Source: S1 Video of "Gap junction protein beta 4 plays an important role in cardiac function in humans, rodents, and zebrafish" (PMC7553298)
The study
The authors examine a family with severe hypertrophic cardiomyopathy in which the patient carries a homozygous GJB4 variant (E204A). They study GJB4 in diseased human and rodent hearts, in cardiomyocytes made from the patient's induced pluripotent stem cells (iPSCs), and in zebrafish.

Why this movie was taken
It is one of two movies (S1 and S2) comparing spheres of iPSC-derived cardiomyocytes from a control line (201B7) and from the patient (made from skin fibroblasts). The file has no descriptive caption or label, so it is unsure which of the two lines this sphere comes from. Cells were differentiated as aggregates, and video was recorded on day 20 after induction, before fixation. The view is a single greyscale panel that looks like transmitted light, with one cell aggregate on a bright background; no fluorescent marker is described. Frame interval, duration and scale are not given.

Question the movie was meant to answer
What are the shape and the contractile behaviour, if any, of this sphere, and how do they compare with those of the other line?

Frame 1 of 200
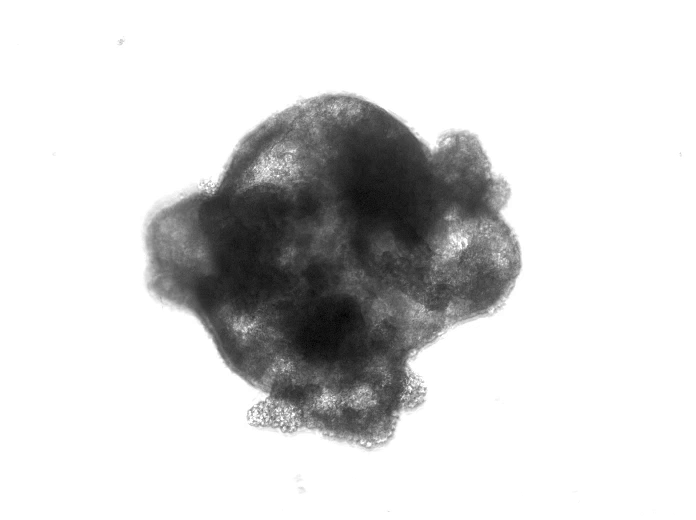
By day 20 of cardiac differentiation, this aggregate of human iPSC-derived cells should contain cardiomyocytes able to beat on their own, probably mixed with non-muscle cells. In such cultures, spontaneously depolarising cells fire action potentials, calcium enters and triggers further release from internal stores, and the sarcomeres shorten. Gap junctions pass the depolarisation from cell to cell, so coupled regions contract together. GJB4 encodes one of the connexins that can build such channels, and the study asks whether the E204A variant disturbs the shape or beating of the tissue; which line this sphere comes from is unknown.

The cells have not formed a simple ball. They have built a large rounded body with several lobes, and its opaque masses mark thick or tightly packed tissue, since contrast here comes from blocked and scattered light. Paler domes with smooth, thin rims suggest thinner tissue or fluid-filled cavities under a surface layer, while grainy clusters of rounded cells at the lower edge look loosely attached, perhaps shedding or dying. Transmitted light cannot show which regions are muscle. A single frame also cannot tell rest from contraction, so the test is whether lobes shorten and relax repeatedly, and whether they do so together.

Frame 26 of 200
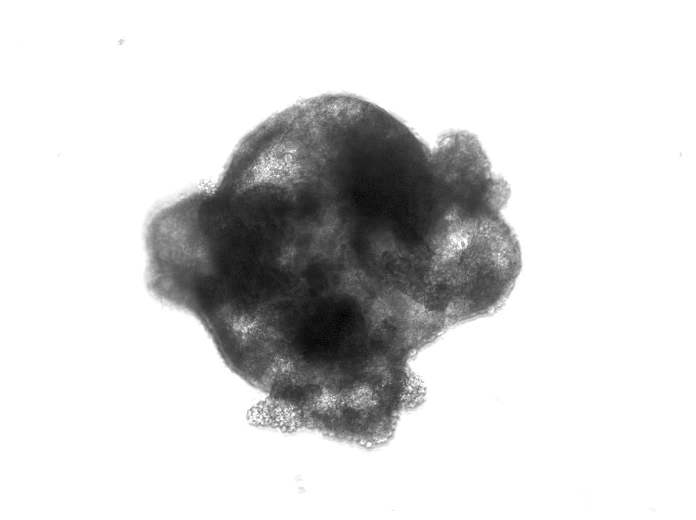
The cardiomyocytes are at rest through frame 26, and no part of the aggregate visibly shortens. The rim, outer lobes, bud and loosely attached clusters keep their positions, and the pale right-hand lobe keeps the same width and brightness. The dense masses darken and lighten slightly from frame to frame without their edges moving, so this is image flicker rather than muscle at work.

The quiet stretch already lasts about 25 frames. Calcium in any muscle cells is probably low, while pacemaker-like cells, if present, depolarise slowly toward threshold; neither is visible here. Contractions too small to move the tissue, or electrical activity without contraction, cannot be excluded. A long rest at the start does not say whether the sphere beats rarely or not at all, says nothing about gap-junction coupling between lobes, and does not identify the line.

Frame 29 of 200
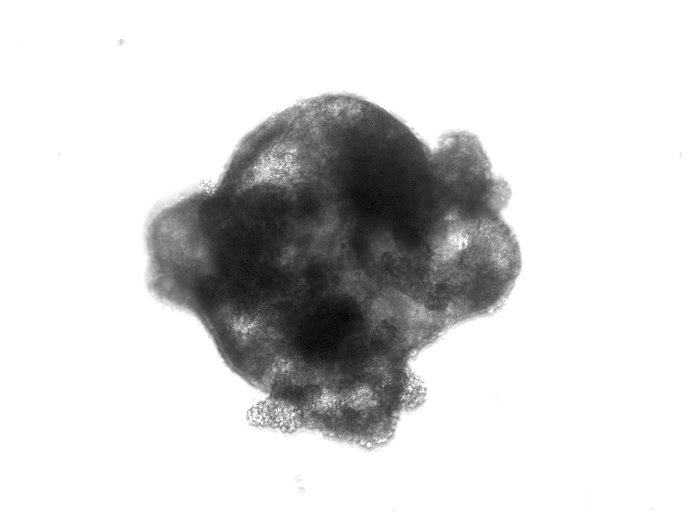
The cardiomyocytes stay at rest through frame 28 and probably begin to contract at frame 29. At that frame the bright window of the right-hand lobe becomes slightly more compact and its wall darkens by a trace, the far left lobe edges inward, and the flank below the right-hand lobe bulges out a little. Small shifts appear on both sides of the aggregate within this one frame, which fits the first moment of a shared contraction better than local flicker or growth.

If so, a pacemaker site has just reached threshold, and the depolarisation is spreading from cell to cell, probably through gap junctions, as calcium enters and sarcomeres start to pull. The movement is still close to the detection limit, so where it began cannot be read from it. One region could also be pulling passive neighbours.

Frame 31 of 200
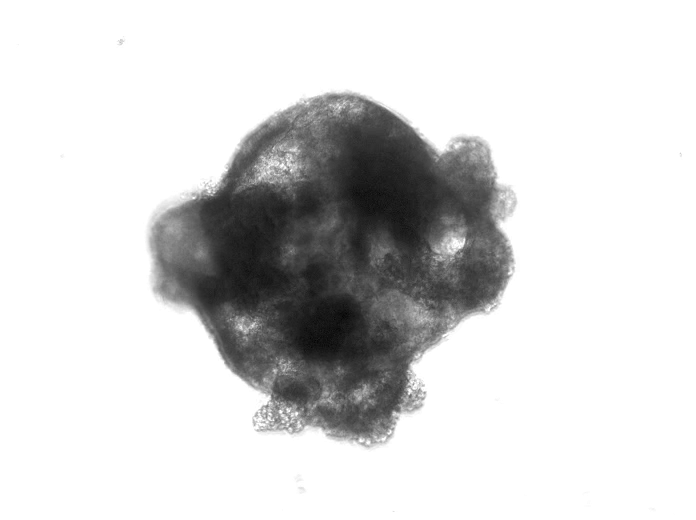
The cardiomyocytes now drive a clear contraction that moves the whole surface, building over two frames with no relaxation yet. The right-hand lobe is pulled inward by about 2% of the sphere's width and darkens, as expected if its wall shortens and thickens, while its bright window narrows to a sharp-edged opening. The bud above is drawn down toward this lobe, deepening the cleft between them. The far left lobe and the loose cell cluster below also shift inward. The top of the large dome and the lower dense mass hardly move, but the dome's shoulder beside the bud and the flank below the right-hand lobe bulge outward, so tissue squeezed in one place is displaced to another. Different parts moving in different directions against still background specks rules out simple drift.

Both sides move from the first frame of the beat, so excitation may spread through gap junctions across the aggregate faster than one frame, but strong regions could also tug passive lobes. The lobe at the lower edge darkens a little later than the right-hand lobe. The line remains unknown.

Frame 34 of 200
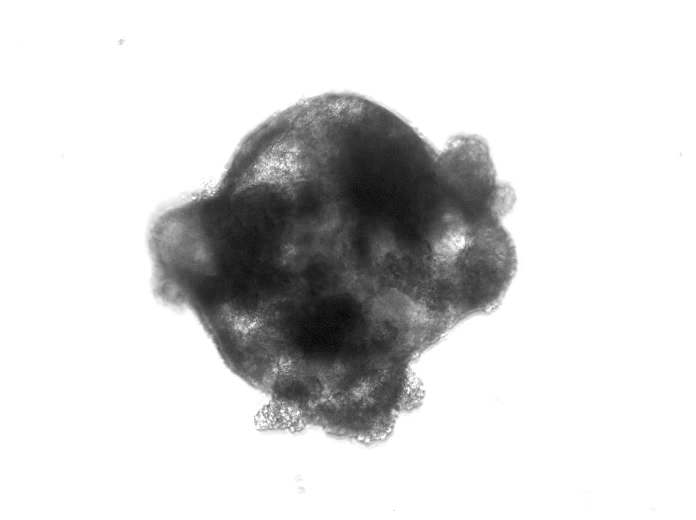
The muscle holds its contraction for about two more frames and then begins to relax, first on the right. The right-hand lobe stays pulled in through frame 33. At 34 its wall moves outward and pales near the cleft, and the bud and small knob above it rise back away from the lobe. The sharp rim of the bright window breaks into fine radiating creases, probably thin wall or matrix folding as tension changes.

This outward recoil supports a real beat. Relaxation would follow as calcium is pumped back into stores by SERCA and expelled by the sodium-calcium exchanger, letting cross-bridges detach and stretched tissue spring back; none of this is visible directly.

The lower loose cluster and bottom edge remain displaced inward, having crept slightly further. Relaxation is therefore uneven, which could reflect later-activated muscle, or soft tissue recoiling slowly. It does not by itself show faulty coupling.

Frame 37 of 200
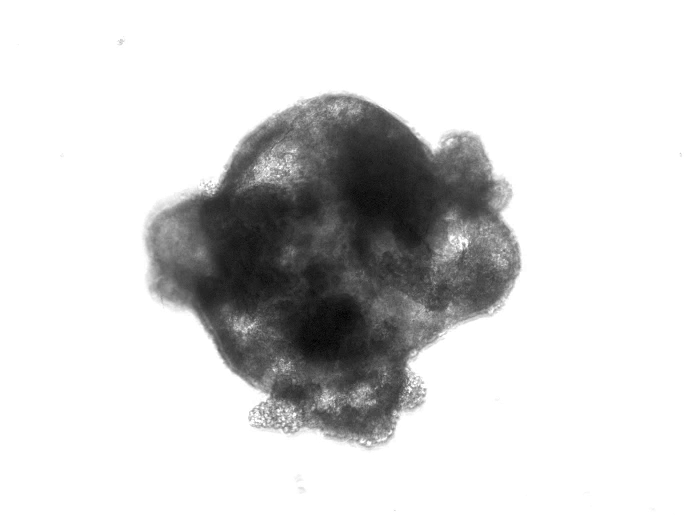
The muscle relaxes through most of the aggregate, and the beat that began at frame 29 is nearly over. The right-hand lobe swells outward and its wall pales in patches as it lengthens and thins, with most of the recoil done by frame 36. The bud and knob above rise away from it, reopening the cleft, and the far left lobe eases outward too. The creases in the bright window give way to a small dark notch, much like the one seen before the beat.

The lower loose cluster now reverses its inward creep and is still moving outward at frame 37, after the right lobe has almost settled. The lag noted earlier was therefore delayed recoil, not lasting displacement. Soft, passively dragged cells could cause it, as could later-activated muscle beneath them.

Shortening took about two frames and recoil at least three, consistent with slower relaxation, probably because calcium removal and cross-bridge detachment take time. One beat gives no rhythm.

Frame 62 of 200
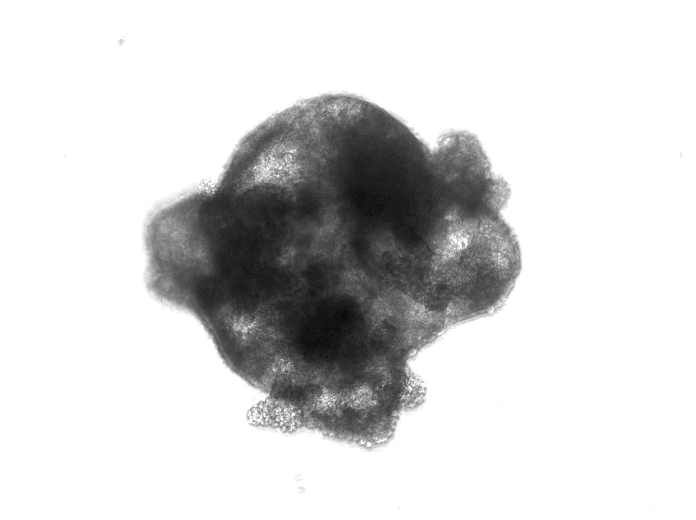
The muscle finishes relaxing and then rests, with no second full contraction visible by frame 62. The far left lobe and the loose cells at the lower edge settle slightly farther outward, in the direction of their earlier recoil, while the right-hand lobe keeps its swollen, relaxed outline. The bud above it also sits a little higher and closer to the body. These shifts are small and slow compared with the beat, so they fit soft tissue settling elastically rather than new shortening.

The rest lasts roughly 25 frames, against about seven for the beat, and a beat of that length should have been caught. Calcium in the muscle cells has probably returned to a low level while pacemaker-like cells drift toward threshold, but neither is visible here. The pause suggests infrequent beating; without a time scale or a second beat, it cannot be called slow or irregular, or linked to the GJB4 variant.

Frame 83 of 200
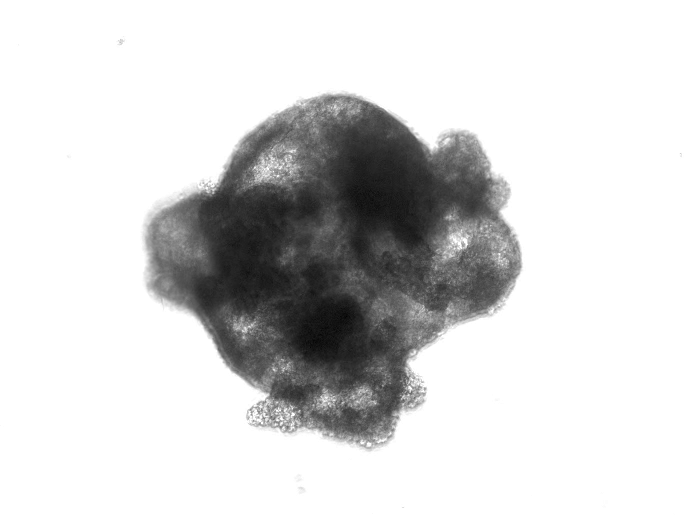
The muscle stays relaxed through frame 83, and no lobe shortens. The right-hand lobe keeps its swollen outline and dark notch, and the bud, far left lobe and loose lower cells hold nearly the positions they had reached by frame 62. The slow settling after the beat has therefore almost ended, as expected once passive tissue reaches elastic balance.

The quiet period now spans about 45 frames, and a beat like the first, lasting about seven frames, should have left a trace. The cardiomyocytes are probably at resting potential with low calcium, and whichever cells set the rhythm have not driven another visible contraction. Local electrical activity too weak to move the tissue cannot be excluded. One beat and a long pause still do not establish a rhythm or identify the line.

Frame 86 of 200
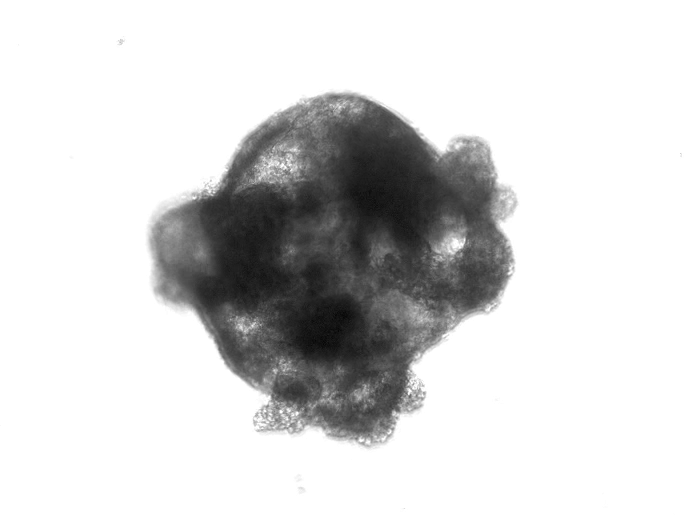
The cardiomyocytes fire a second full beat, about 55 frames after the first began, so this sphere contracts repeatedly with long rests. Shortening begins faintly at frame 84 on both sides at once: the bright window of the right-hand lobe loses its dark notch while the far left lobe already edges inward. By 85 the right-hand lobe has pulled inward and darkened, the window is again a compact opening, and the bud and knob have swung down toward the lobe. By 86 most motion has slowed near peak contraction, but the lobe at the lower edge darkens about one frame behind the right-hand lobe and its loose cells are still creeping inward.

The same regions move in nearly the same pattern as before, suggesting a stable pacemaker site and conduction path, or simply fixed mechanical links. The right side shows no lead over the left, so this sampling does not locate the pacemaker. The lag of the lower lobe could be slower conduction through gap junctions or passive dragging. One interval cannot show whether the rhythm is regular or identify the line.

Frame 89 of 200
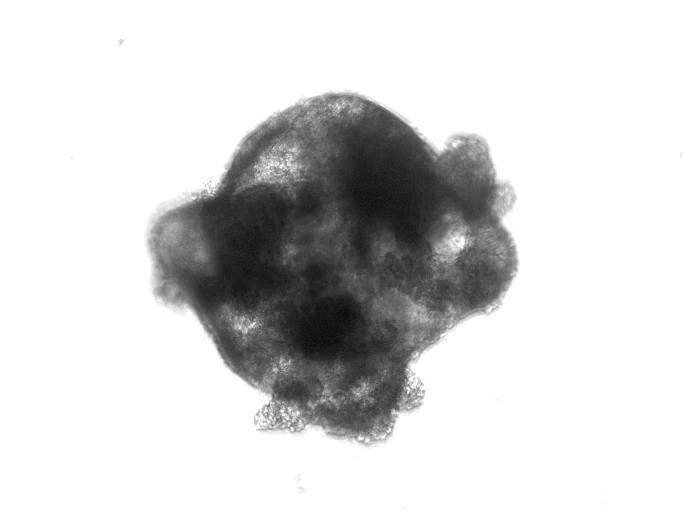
The muscle holds its second contraction for about two frames and then begins to relax, again on the right. The right-hand lobe stays pulled in and dark through frame 87. At 88 its wall starts to pale near the cleft and the bud above begins to rise. By 89 the lobe bulges outward, and fine creases have broken up the edge of the bright window, as in the first beat.

Relaxation starts about four frames after onset in both beats, so contraction lasts a similar time at this sampling. That fits a repeatable cycle of calcium release and removal, although calcium itself is not visible. The loose lower cells and bottom edge remain drawn inward, while the far left lobe has eased out only slightly. This repeated lag makes a fixed cause more likely than chance: soft tissue recoiling slowly, or muscle activated later. Motion alone cannot separate these, or tie the lag to GJB4.

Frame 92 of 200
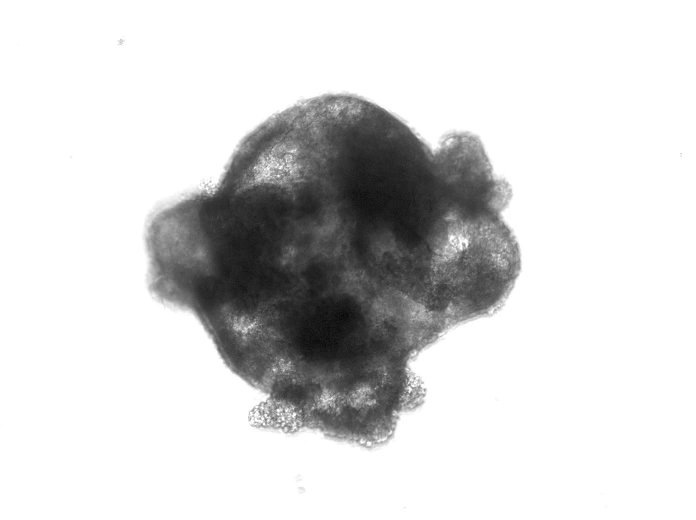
The muscle completes most of its second relaxation, repeating the order of the first beat. The right-hand lobe does most of its remaining recoil by frame 91: its wall bulges outward and pales into a grainy texture as the tissue lengthens and thins, the creases fade, and a small dark notch returns in the bright window. The bud and knob rise away from it, and the far left lobe eases outward.

The lower tissue follows more gradually. The loose cells are still edging outward at frame 92, and pale patches open inside the lobe they are attached to. That lobe is therefore thinning or unfolding internally, not just being carried along. This makes contractile cells within it somewhat more plausible, although passive stretch could look the same.

Shortening again took about two frames and recoil at least four, so the asymmetry repeats, probably reflecting calcium removal, cross-bridge detachment and viscoelastic recoil together. It reveals no defect specific to GJB4.

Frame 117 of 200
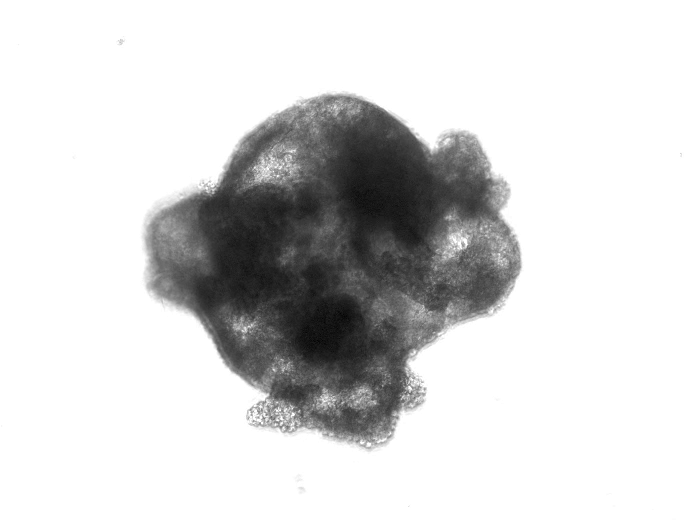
The muscle finishes its second relaxation and rests again, with no new contraction up to frame 117. The far left lobe and the loose lower cells ease slightly farther outward, apparently mostly by about frame 105, and the bud settles a little higher and closer to the body. The right-hand lobe keeps its swollen outline and notched window. The same small, slow settling in the same places followed the first beat, while background specks stay fixed, so this is most likely viscoelastic recoil of soft tissue after its cardiomyocytes have stopped pulling.

Such a repeat means that the beat leaves no lasting deformation and that each contraction starts from nearly the same resting shape. Calcium is probably low again, with pacemaker-like cells drifting toward threshold, though neither is visible. If the first interval of about 55 frames reflects a steady pacemaker, the next beat should begin near frame 139; a marked departure would point to irregular firing. Neither outcome alone would identify the line.

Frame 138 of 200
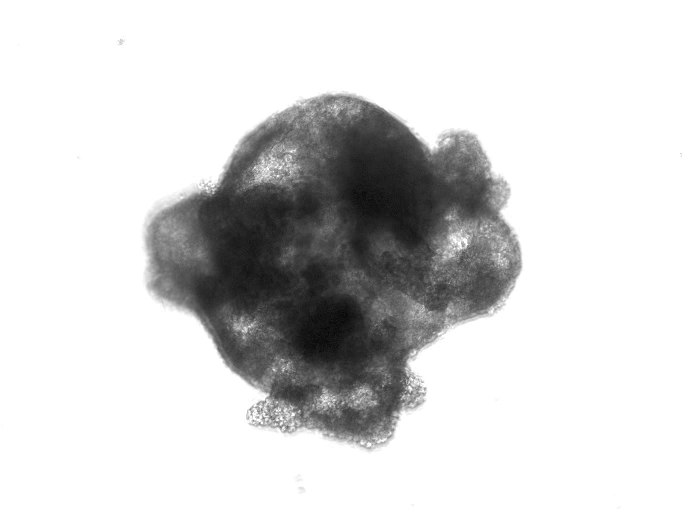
The muscle stays at rest through frame 138, and no lobe shortens. The right-hand lobe keeps its swollen outline and notched bright window, while the bud, far left lobe and loose lower cells hold their positions, so the elastic settling after the second beat is over. A full beat lasting about seven frames would have been seen. Slight changes in the darkness of the dense masses come and go without any movement of their edges, so they are not evidence of local contraction.

The second interval has now run for 54 frames, one short of the first interval of about 55. The predicted beat has not visibly started, but its onset could be only a frame or two away, so this neither confirms nor rules out a steady pacemaker. The cells that set the rhythm are probably still depolarising toward threshold, with calcium low in the muscle. A delay of many more frames would suggest variable firing or failed conduction, which motion alone could not tell apart.

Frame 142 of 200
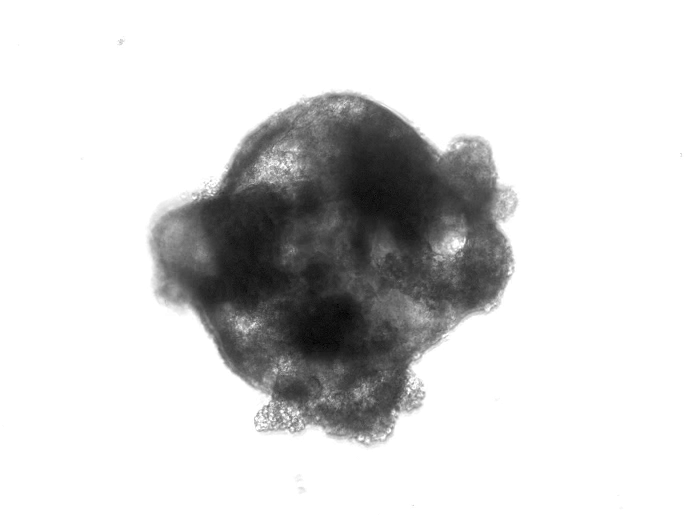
The cardiomyocytes fire a third full beat, starting at frame 139, when a steady pacemaker predicted. Both start-to-start intervals are now about 55 frames and agree to within a fraction of a frame, so firing looks regular, though two intervals are few.

Both sides start together again: at 139 the right-hand lobe's bright window becomes compact and its wall is smeared by fast movement, while the far left lobe has already covered nearly half of its inward path. By 140 the right-hand lobe has pulled inward and darkened as the bud and knob swing down, and by 141–142 the contraction is near its peak. The loose lower cells start moving inward about a frame later, and the pale patches in their lobe, which opened during the last relaxation, close up again. That lobe therefore thickens or folds with each beat, through its own muscle or through compression by neighbours.

The repeated order fits a fixed pacemaker site and conduction path, with pacemaker-like cells probably reaching threshold at a constant pace, but the site could lie on either side or in the interior. Regular beating alone does not identify the line.

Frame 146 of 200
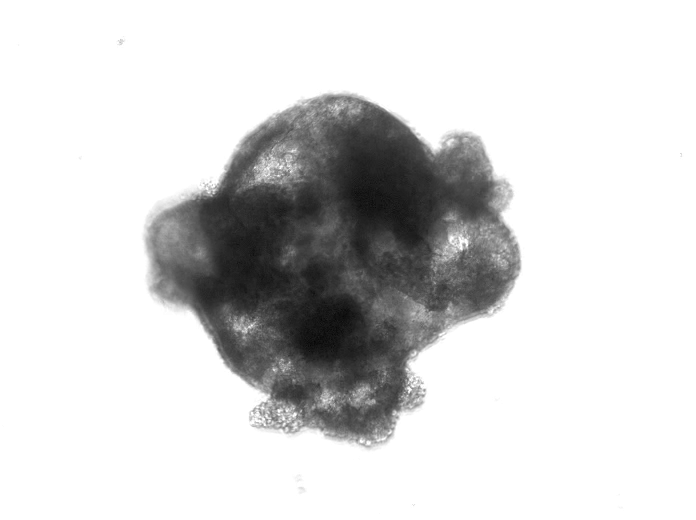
The muscle relaxes from its third beat in the same order as before, so the mechanical cycle is now repeatable over three beats. Recoil starts at frame 143, about four frames after onset, as the right-hand lobe's wall begins to bulge. It is fastest over 144–145: the wall lengthens, thins and pales, the bud and knob rise, and the creased bright window regains its dark notch by 146. The loose lower cells hold until 144, then move outward as pale patches reopen in their lobe, so their lag also repeats.

The paling stops at a sharp edge where the lobe joins the darker interior, so the large thickness change belongs mainly to the lobe wall. A passive, fluid-filled lobe would probably swell when the rest contracted; this one shrinks, making muscle in its own wall more likely, though pulling from inside remains possible. The steady contraction time probably reflects consistent calcium release and clearance. If pacing holds, the next beat should start near frame 194.

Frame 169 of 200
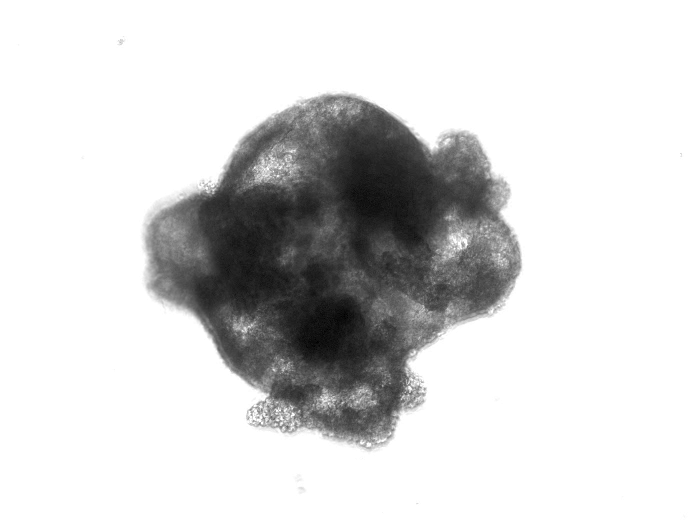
The muscle has completed its third relaxation and is resting again, with no extra or early beat through frame 169. The bud eases slightly farther up and toward the body, and the loose lower cells edge outward by a small amount, mostly within the first ten frames or so. The right-hand lobe keeps its swollen outline and notched window. This late settling has now followed all three beats, supporting passive viscoelastic recoil after the cardiomyocytes stop pulling, with no visible build-up of deformation from beat to beat.

Shortening and the main recoil fill only about seven or eight of each 55-frame cycle, so the sphere spends most of its time relaxed. During such rests in other iPSC-derived cardiomyocytes, pacemaker-like cells depolarise slowly through inward currents and calcium cycling, and this probably sets the interval here. The quiet so far fits the beat expected near frame 194 but does not yet test it, and says nothing about the line.

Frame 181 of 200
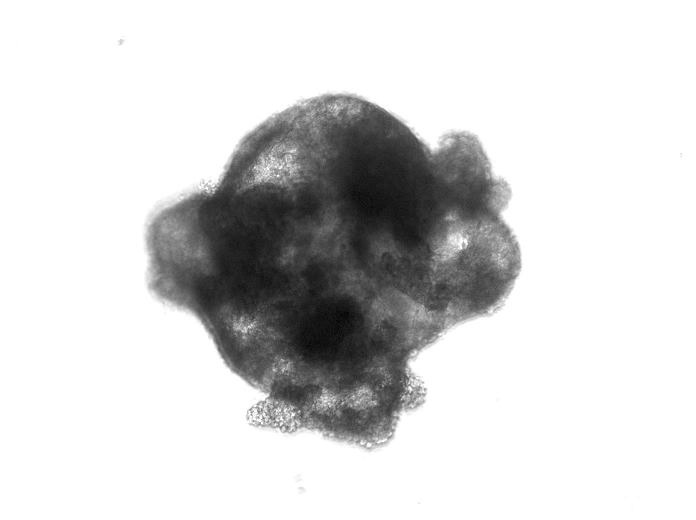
The muscle rests through frame 180, then probably begins a fourth contraction at frame 181, about 42 frames after the third began and well before the 55 that a steady pacemaker predicted. Until 180 the right-hand lobe keeps its swollen outline and notched bright window, and the bud, far left lobe and loose lower cells hold essentially the same positions, so elastic settling is over. At 181 the bright window begins to close, the far left lobe edges inward and the flank below the right-hand lobe bulges slightly, the same small changes that opened the earlier beats.

The dense masses vary faintly in darkness during the rest without their edges clearly moving, which is no more than image flicker.

Some pacemaker-like cells have therefore probably reached threshold early, by faster depolarisation or spontaneous calcium release, though neither is visible. The movement is still slight, so whether it becomes a full beat is not yet shown.

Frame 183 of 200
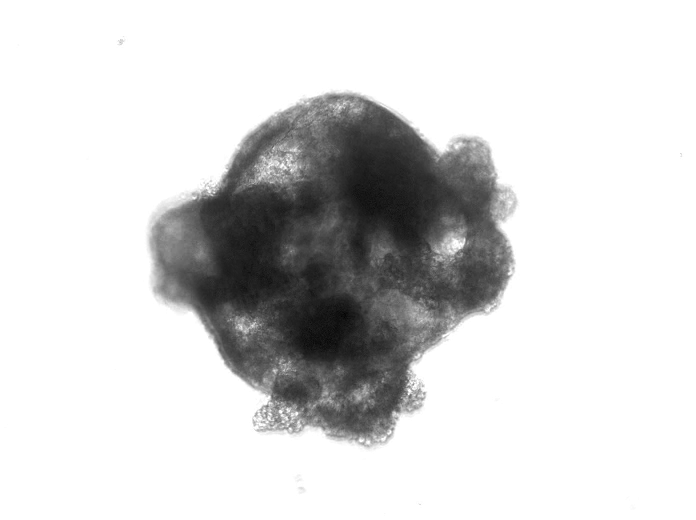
The cardiomyocytes carry the early contraction into a full fourth beat, which began at frame 181, about 42 frames after the third rather than the expected 55. The steady rhythm I inferred from two intervals was premature: the third is nearly a quarter shorter.

The beat itself is familiar. At 182 the right-hand lobe's window becomes compact and its wall smears with fast movement as the bud swings down. By 183 the lobe has pulled inward and darkened, the far left lobe has moved in, and the pale patches in the lower lobe are closing. The loose lower cells blur at 182 but have covered little of their path, and their lobe again darkens almost a frame behind the right-hand lobe, the same lag as before.

This similar pattern makes the same starting region and conduction path likely. Its pacemaker-like cells probably reached threshold sooner, through faster depolarisation or spontaneous calcium release; a competing site is possible. Frames dropped during the still rest could also shorten the interval. Variable timing does not identify the line.

